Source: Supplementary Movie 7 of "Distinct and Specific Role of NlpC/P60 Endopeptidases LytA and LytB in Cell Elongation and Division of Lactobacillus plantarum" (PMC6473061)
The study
The authors inactivate, singly or in pairs, the four predicted NlpC/P60 endopeptidases (LytA, LytB, LytC, LytD; enzymes that cut peptide chains of the cell wall peptidoglycan) of the rod-shaped bacterium Lactobacillus plantarum, and examine growth and cell shape.

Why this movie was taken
It follows live cells of the double mutant MCD20215, in which lytB is deleted and the only intact lytA copy is under a nisin-inducible promoter. Conditional strains were grown overnight with nisin (25 ng/ml); here nisin is absent (N0), so LytA is progressively depleted. This is the second of two example movies of this strain ("Cell 2"). Single greyscale panel, apparently phase contrast (100x objective): cells look dark with bright halos; no fluorescent marker is indicated. Time-lapse imaging used MRS-medium agarose pads; 30°C is stated for other time-lapses in the paper. Frame interval and total duration are not given, and no clock or scale bar is visible in the frames provided.

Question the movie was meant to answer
What happens to the shape, growth, division and arrangement of cells without LytB as LytA is depleted?

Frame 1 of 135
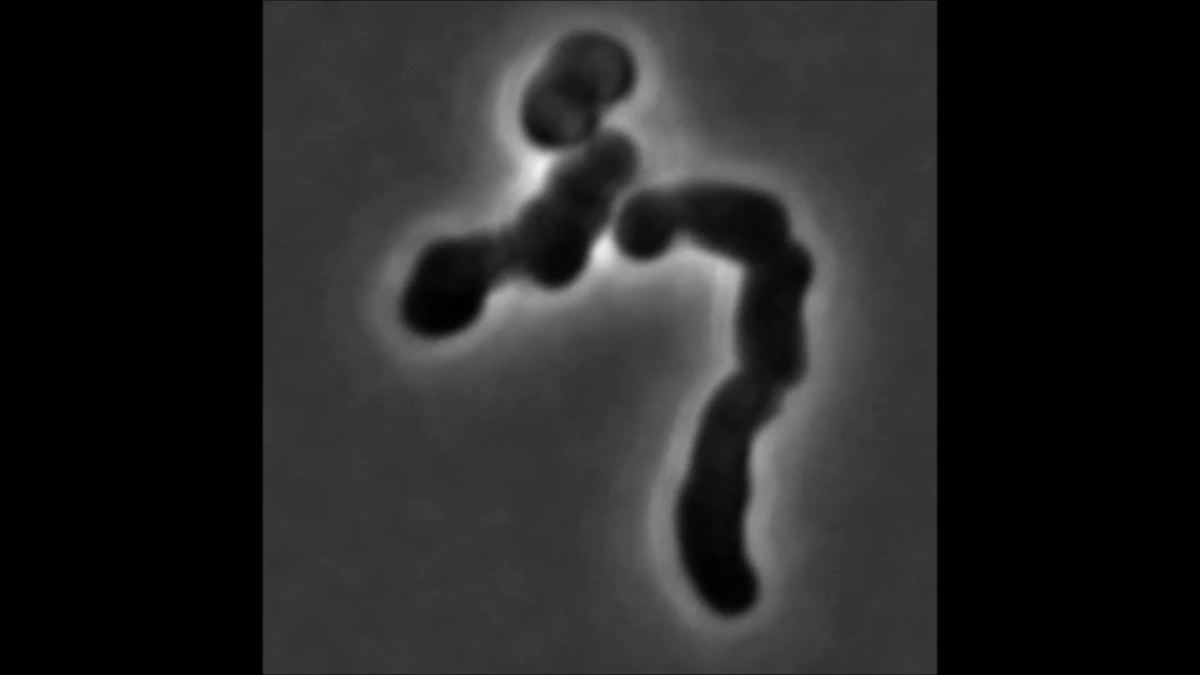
*Lactobacillus plantarum* normally grows as a straight rod inside a single peptidoglycan sacculus, in which glycan strands are cross-linked by short peptides. To elongate, a rod must open some of this mesh while inserting new strands. To divide, it builds a septum and then cuts the shared wall so that the daughters separate. NlpC/P60 endopeptidases such as LytA and LytB cut the peptide stems, so they could act in side-wall expansion, septal splitting or both. These cells lack LytB, and without nisin they make little or no new LytA. Existing enzyme should be diluted by growth and lost by turnover, so the movie tests what the wall can still do.

The cells are already abnormal. One chain joins curved, unevenly wide segments at kinked junctions, ending in a nearly spherical unit on one side and a long bent rod on the other. Its neighbours are short, lobed and bulging, so width control is poor, and constrictions without clear gaps suggest that daughters remain attached. Two rounded, overlapping cells look paler than the rest, perhaps from lost cytoplasmic density, though lying partly out of focus could also explain it. A single frame cannot show growth, and these defects may reflect LytB loss, depletion already under way, or both.

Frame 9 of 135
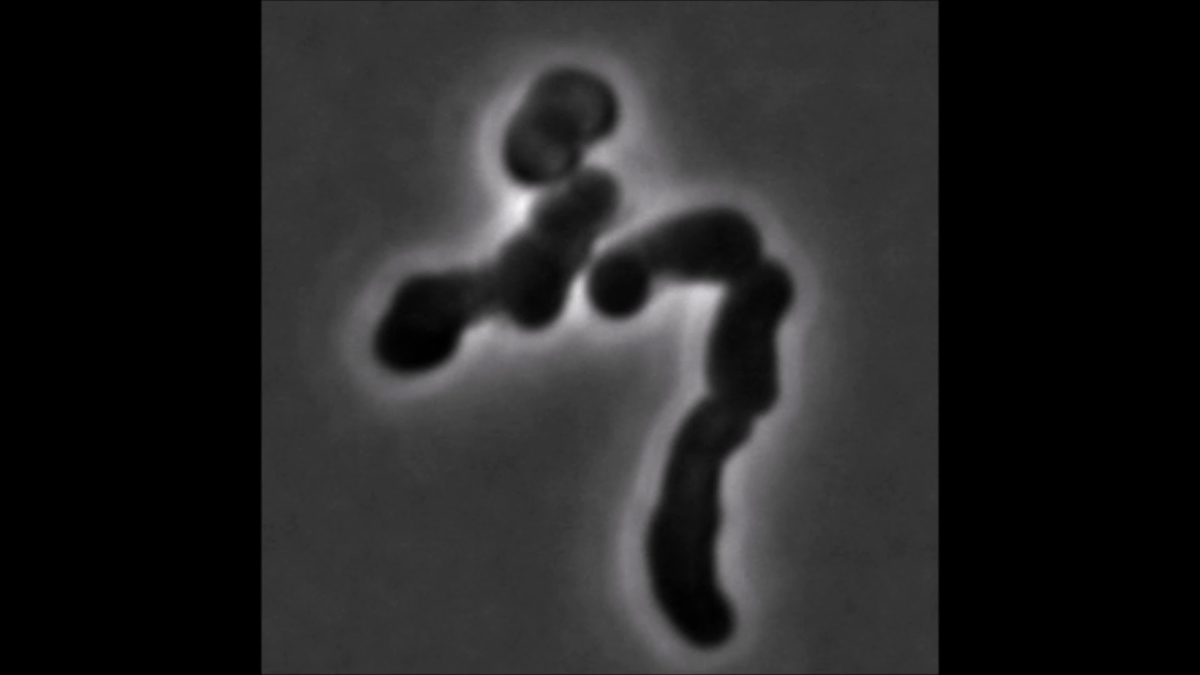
The chain bends at its joints while its segments stay joined. The short rod next to the spherical end unit pivots against both neighbours, deepening the notch at its far junction and making the sphere's outline more distinct. Each segment keeps roughly its own shape, so the junctions act as hinges. A shared wall split only partway round the circumference would do this, which would fit poor septal cleavage without LytB and with LytA falling. Wild-type daughters in the paper's companion movie also pivot while their poles still touch, however, so hinging alone does not prove a separation defect.

Frames 1 to 8 hold one exposure, so this is a single step between two time points, and how fast the chain moved cannot be told. The cells' dark footprint is about 5 to 8% larger, so they are probably growing, although focus could contribute. No new cell separates, and the bulging neighbours persist. The two rounded cells remain pale, with no sign of further lysis.

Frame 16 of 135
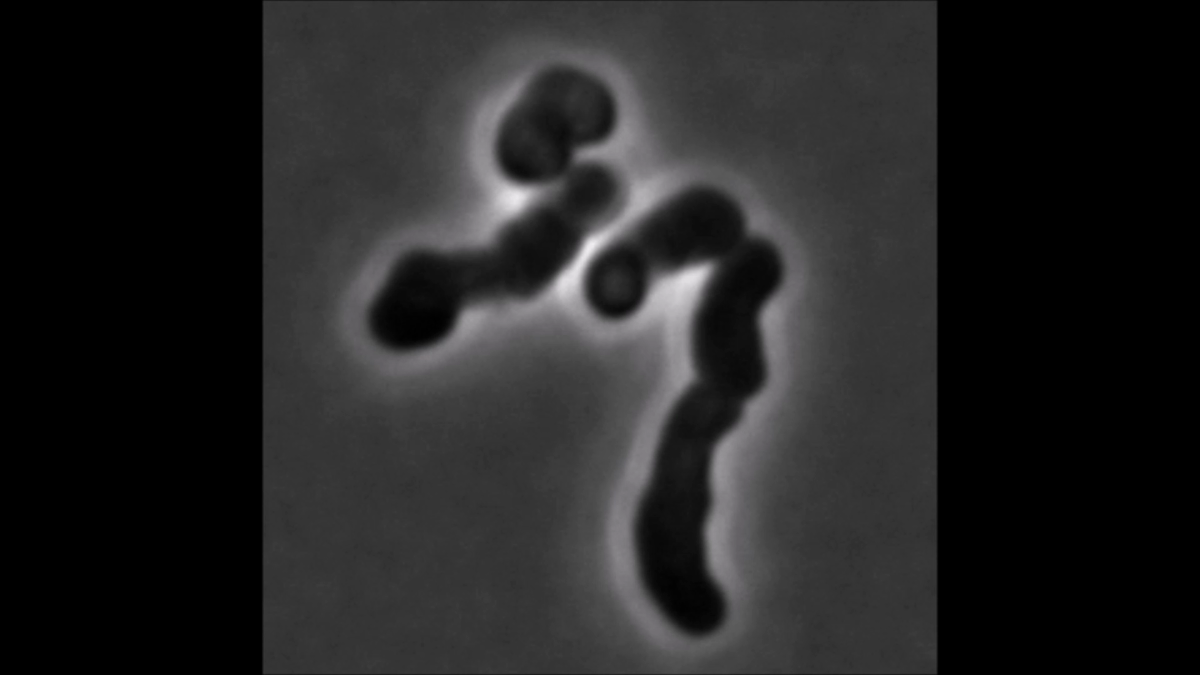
The chains keep folding at their joints and release no cells. The short rod swings again on both its junctions, and the notch between it and the next segment now separates two rounded poles more clearly, though they still touch. That next segment's pole has begun to project past the short rod's end, and the segment itself starts to bend. Partly cut septa would allow this, as would the ordinary pivoting of new poles. In the neighbouring cluster, the middle bulging unit turns into line with its partners, and the end unit becomes a distinct round body behind a sharper constriction. This could be late septal splitting, or rotation exposing a constriction already there. The long rod gains little length over this step, and the cells' total footprint hardly changes.

The spherical end unit develops a paler centre inside a dark rim. It may be losing cytoplasmic density, but it keeps its outline, and tilting out of focus could give the same look. That caution extends to the two rounded cells: their pale patches have faded, so my earlier suggestion of lost cytoplasmic density there is now weaker.

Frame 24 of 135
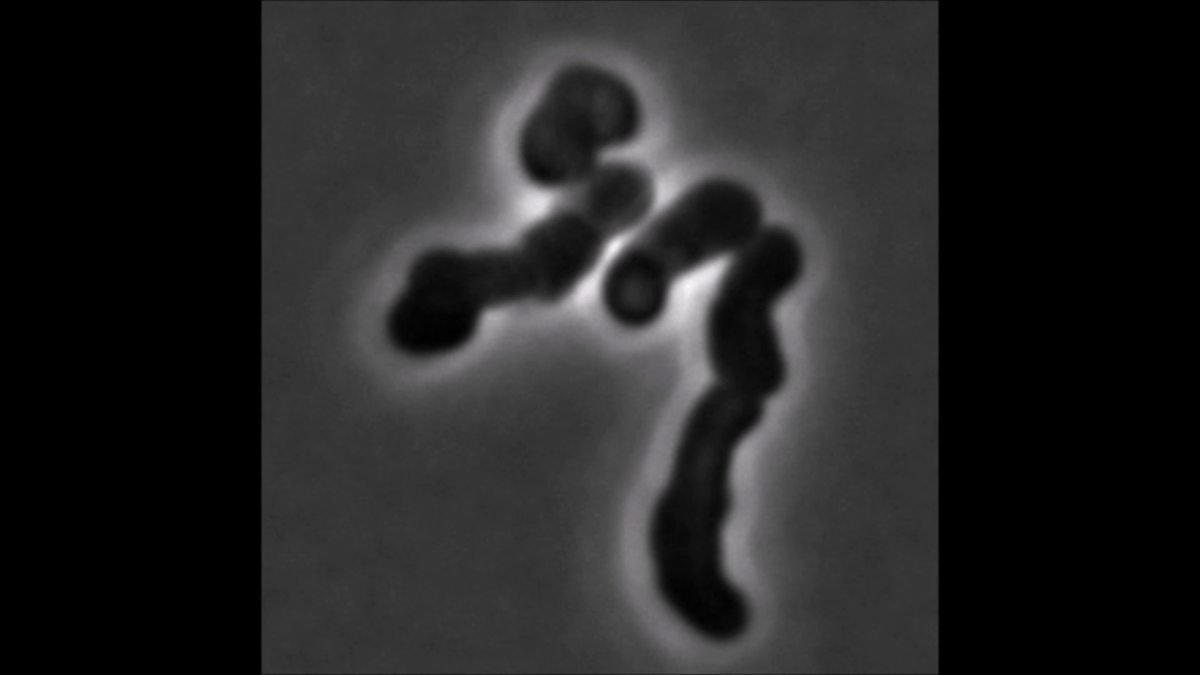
The cells are still adding volume, and no daughters separate. Their dark footprint is about 7% larger than in the previous exposure. The segment next to the short rod accounts for part of this: it lengthens toward its free-projecting pole and bends more at its middle, perhaps where a septum is forming. The short rod and its spherical partner also span slightly more length, so axial growth continues. The round end unit of the bulging cluster swells slightly without lengthening into a rod, while its narrow junction still holds it to its neighbour. Turgor may be stretching a wall whose insertion is no longer directed along a long axis, though rotation or defocus could also widen this paler profile.

At the cluster's other end, a notch divides the large dark mass into two lobes more clearly. That may be a septum starting to split, or turning that exposes an older constriction. The long rod changes little apart from a somewhat stronger bend near its free pole. The sphere keeps its pale centre and dark rim without shrinking or leaking, which makes lysis less likely. It could be a short rod tilted end-on.

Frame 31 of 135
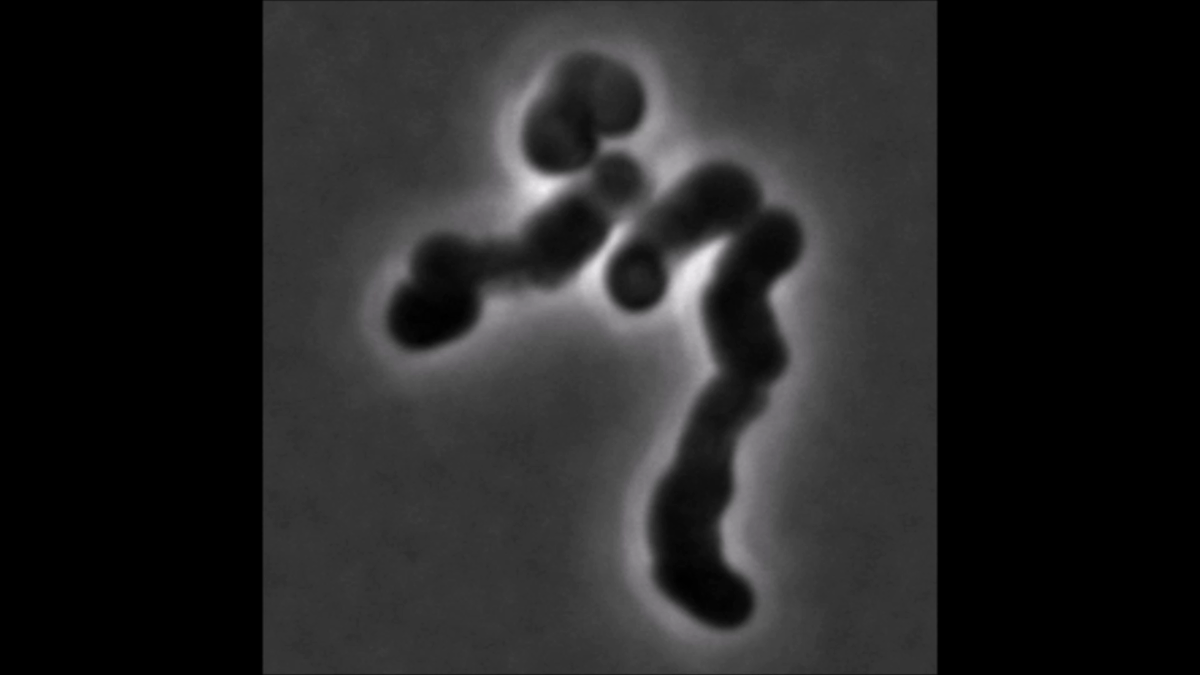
Daughters become more distinct along the chains without coming apart. The segment between the short rod and the long rod now kinks at its middle, with a dent on the outer side of the bend, as a rod does when a new division site starts to give. In the bulging cluster, the notch in the large end mass deepens until two rounded lobes show, still touching at their base. The thin segment linking them to the middle unit looks narrower and paler, while the middle unit stands out as a short, thick rod. The two overlapping rounded cells also show a sharper cleft.

The whole field is softer in this exposure and every cell's dark profile shrinks a little, so the smaller round end unit does not argue against swelling. The same applies to the sphere's darker centre, although its intact outline still speaks against lysis.

The long rod gains no clear length. Its thinner, paler half contrasts with a thicker, bent half, suggesting that width is uneven even within one segment. That would fit poorly patterned side-wall synthesis, though tilt could exaggerate it.

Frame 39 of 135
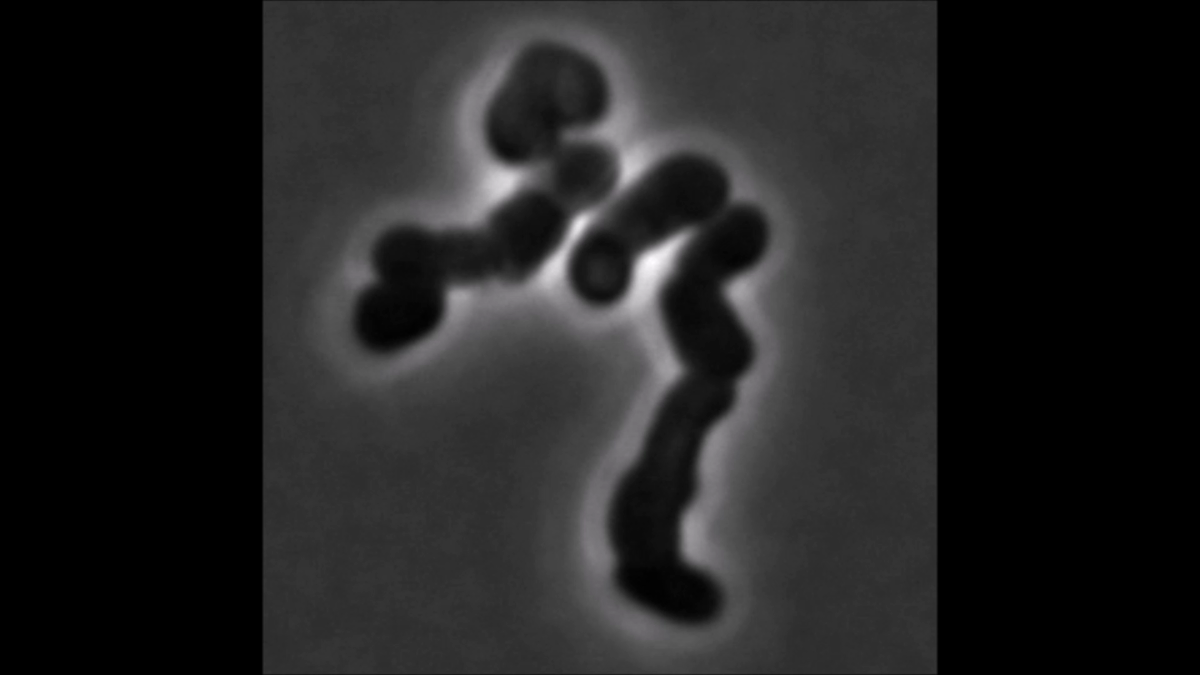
Division sites that were hard to see become clear junctions, so these cells can still place septa; no daughter is released in this step. The clearest case is the long rod, which folds near its free pole: a notch now marks off a short, dark end segment set at an angle to the shaft. What looked like a single bent rod is therefore probably at least two joined cells. This looks more like hinging at an existing septum than new growth. The neighbouring segment also bends into a sharper elbow, as if it were dividing into two arms, and the cleft between the two end lobes of the bulging cluster deepens while they still touch. Slow septal cutting is one explanation. Wild-type daughters also stay in contact for several exposures after constricting, so failed cutting cannot be concluded yet.

The field is sharper again. The cluster's thin link looks thicker and darker, so its earlier narrowing was probably tilt or focus, and the small round unit and the sphere's pale centre return with it. The round unit's swelling is therefore still open.

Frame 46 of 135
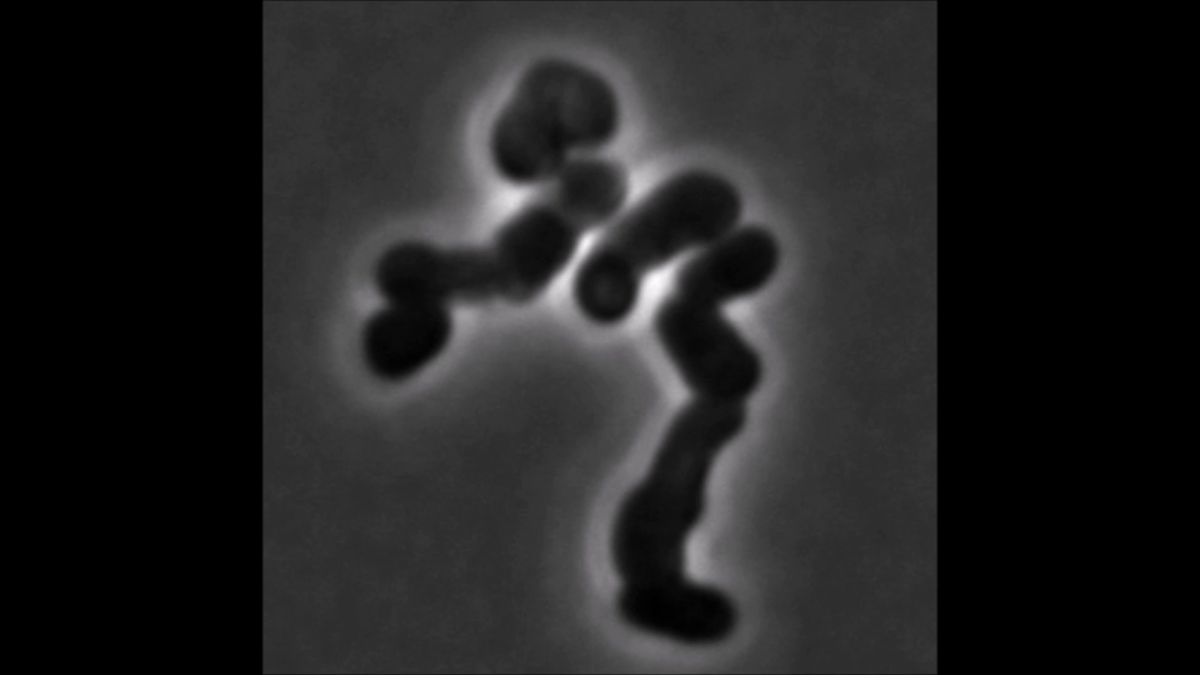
The main chain folds further at its weak junctions, and slow elongation probably helps to drive this. The two arms of the elbow each look slightly longer, the elbow sticks out further, and the dark end segment swings to a steeper angle against the shaft. The chain's two ends have nevertheless drawn slightly closer, as expected if segments lengthen while friction with the agarose resists sliding and partly split septa yield as hinges. Passive pivoting could explain much of the same change, since the length gains are small.

The short rod and its spherical partner also span slightly more, so loss of LytB with LytA falling has apparently not stopped growth. In the bulging cluster, the outermost lobe turns on its narrow contact without being released. Its pivoting suggests that the remaining link is small, though still enough to tether the daughters. The pale rounded pair barely changes, and no cell lyses.

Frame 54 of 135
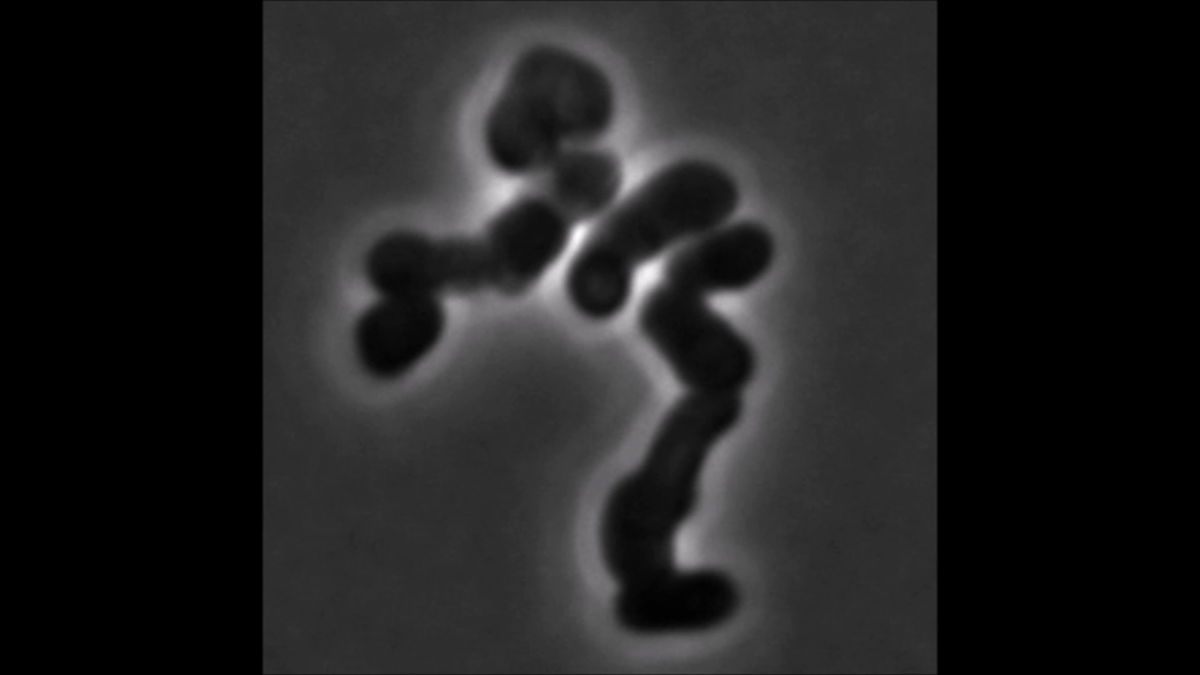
The chain keeps elongating while most segments stay joined, so added wall probably turns into further folding. The elbow's apex protrudes further, and the pole of its outer arm now projects past the tip of the short rod. Their contact has moved from pole against pole toward pole against flank, and the boundary between them is becoming paler. Wild-type daughters slide past each other in the same way as they part, so this junction may be loosening, although the two still touch. The dark end segment also looks slightly longer, and its free pole has swung back toward the shaft, closing the angle between them. That pivot is larger than the length gain, so growth alone is unlikely to explain it. Probably a partly split septum yielded under stress from growth or from contact with the agarose.

The long shaft's width is becoming less even: its thicker half bulges outward behind a clearer shoulder, while the other half stays narrow. This could reflect misdirected side-wall insertion as LytA falls, or another septum inside the shaft becoming visible as the chain bends.

The bulging cluster barely changes, and no cell is clearly released or lyses.

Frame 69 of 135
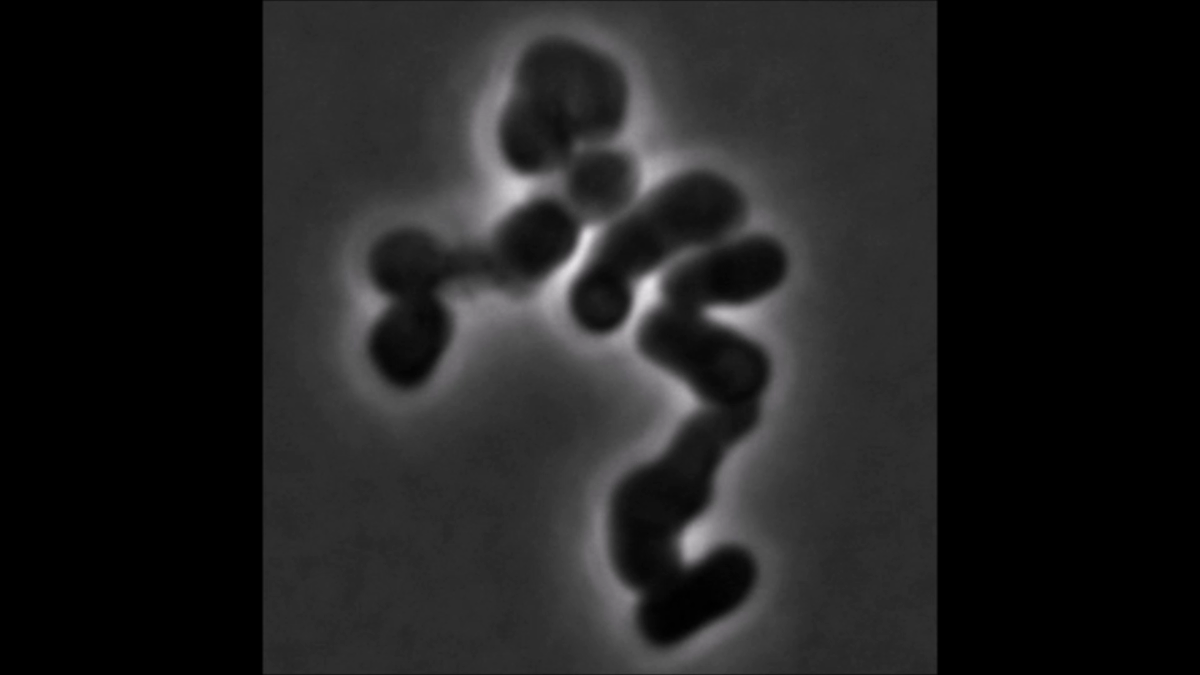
The elbow segment completes its change from one bent rod into two arms, divided by a deep cleft and joined only at the apex, and growth continues: the outer arm lengthens by about 12% between frames 61 and 69. A sharp density step appears inside it at frame 61, a dark outer half against a paler inner half, probably marking a further septum between separate cytoplasms. Beside it, the boundary with the short rod fades to background brightness as the arm's pole moves past the rod's tip. The body of that junction has probably parted, though a thin wall tether would not be seen.

The dark end segment swings further and now looks like a distinct rod, yet its junction with the shaft stays dark and solid. The shaft's thick half bends more sharply against its narrow half, favouring a joint there.

In the bulging cluster, the thin link shrinks at frame 61 to a pale strand and stays thin when the field sharpens at frame 69. It may have lost contents or tipped out of the focal plane; nothing here separates the two. The lobe beside it is also slightly paler.

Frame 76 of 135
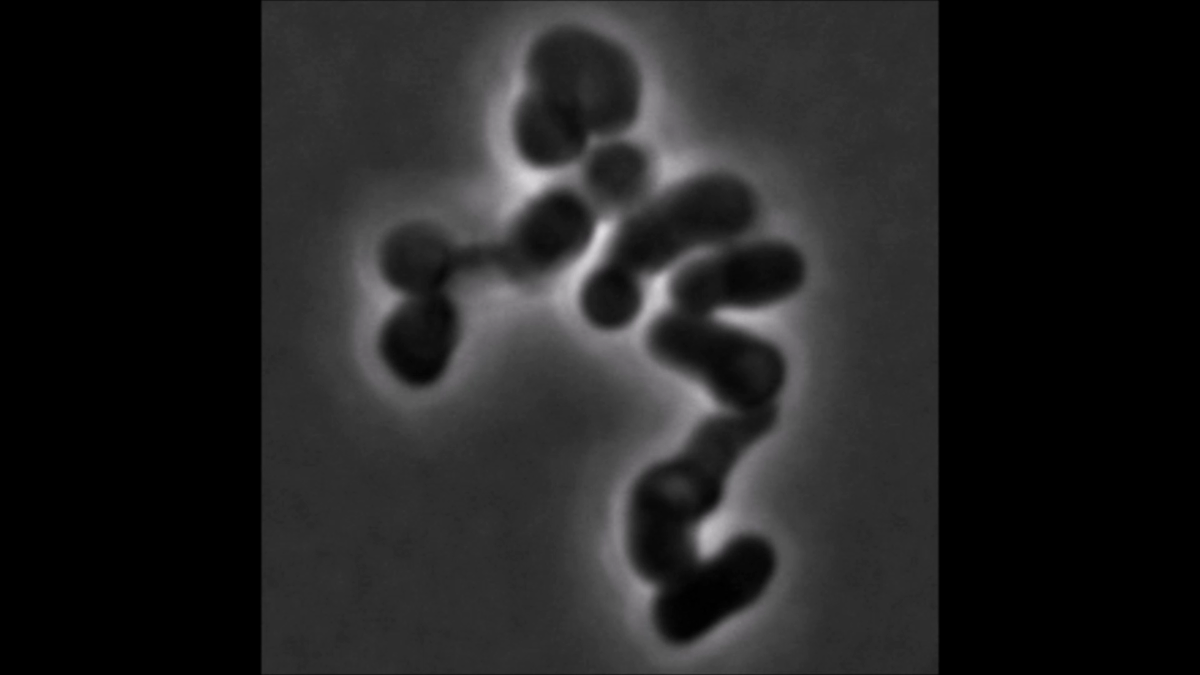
The long shaft now resolves into at least two compartments, supporting the joint suspected earlier. Its thick half ends in a rounded shoulder where the narrow half meets it, and that shoulder abruptly develops a pale centre inside a dark rim. Probably a cell pole is tilting up from the agarose as the chain buckles; local loss of contents is less likely because the rim stays intact. The narrow half, already paler than the thick half, fades further and tapers toward the elbow, so it may be losing cytoplasmic density, though tilt could do this too.

In the bulging cluster, the link stays a thin, pale strand, which fits either a collapsed segment or one lying out of focus. The rounded lobe next to it keeps its outline but goes on paling. It may be a thick, rounded cell moving out of focus, or its cytoplasm may be becoming less dense.

The density step in the elbow's outer arm persists, as expected for a septum. Both arms and the dark end segment each gain about 4 to 5% in length. The end segment's junction with the shaft still holds.

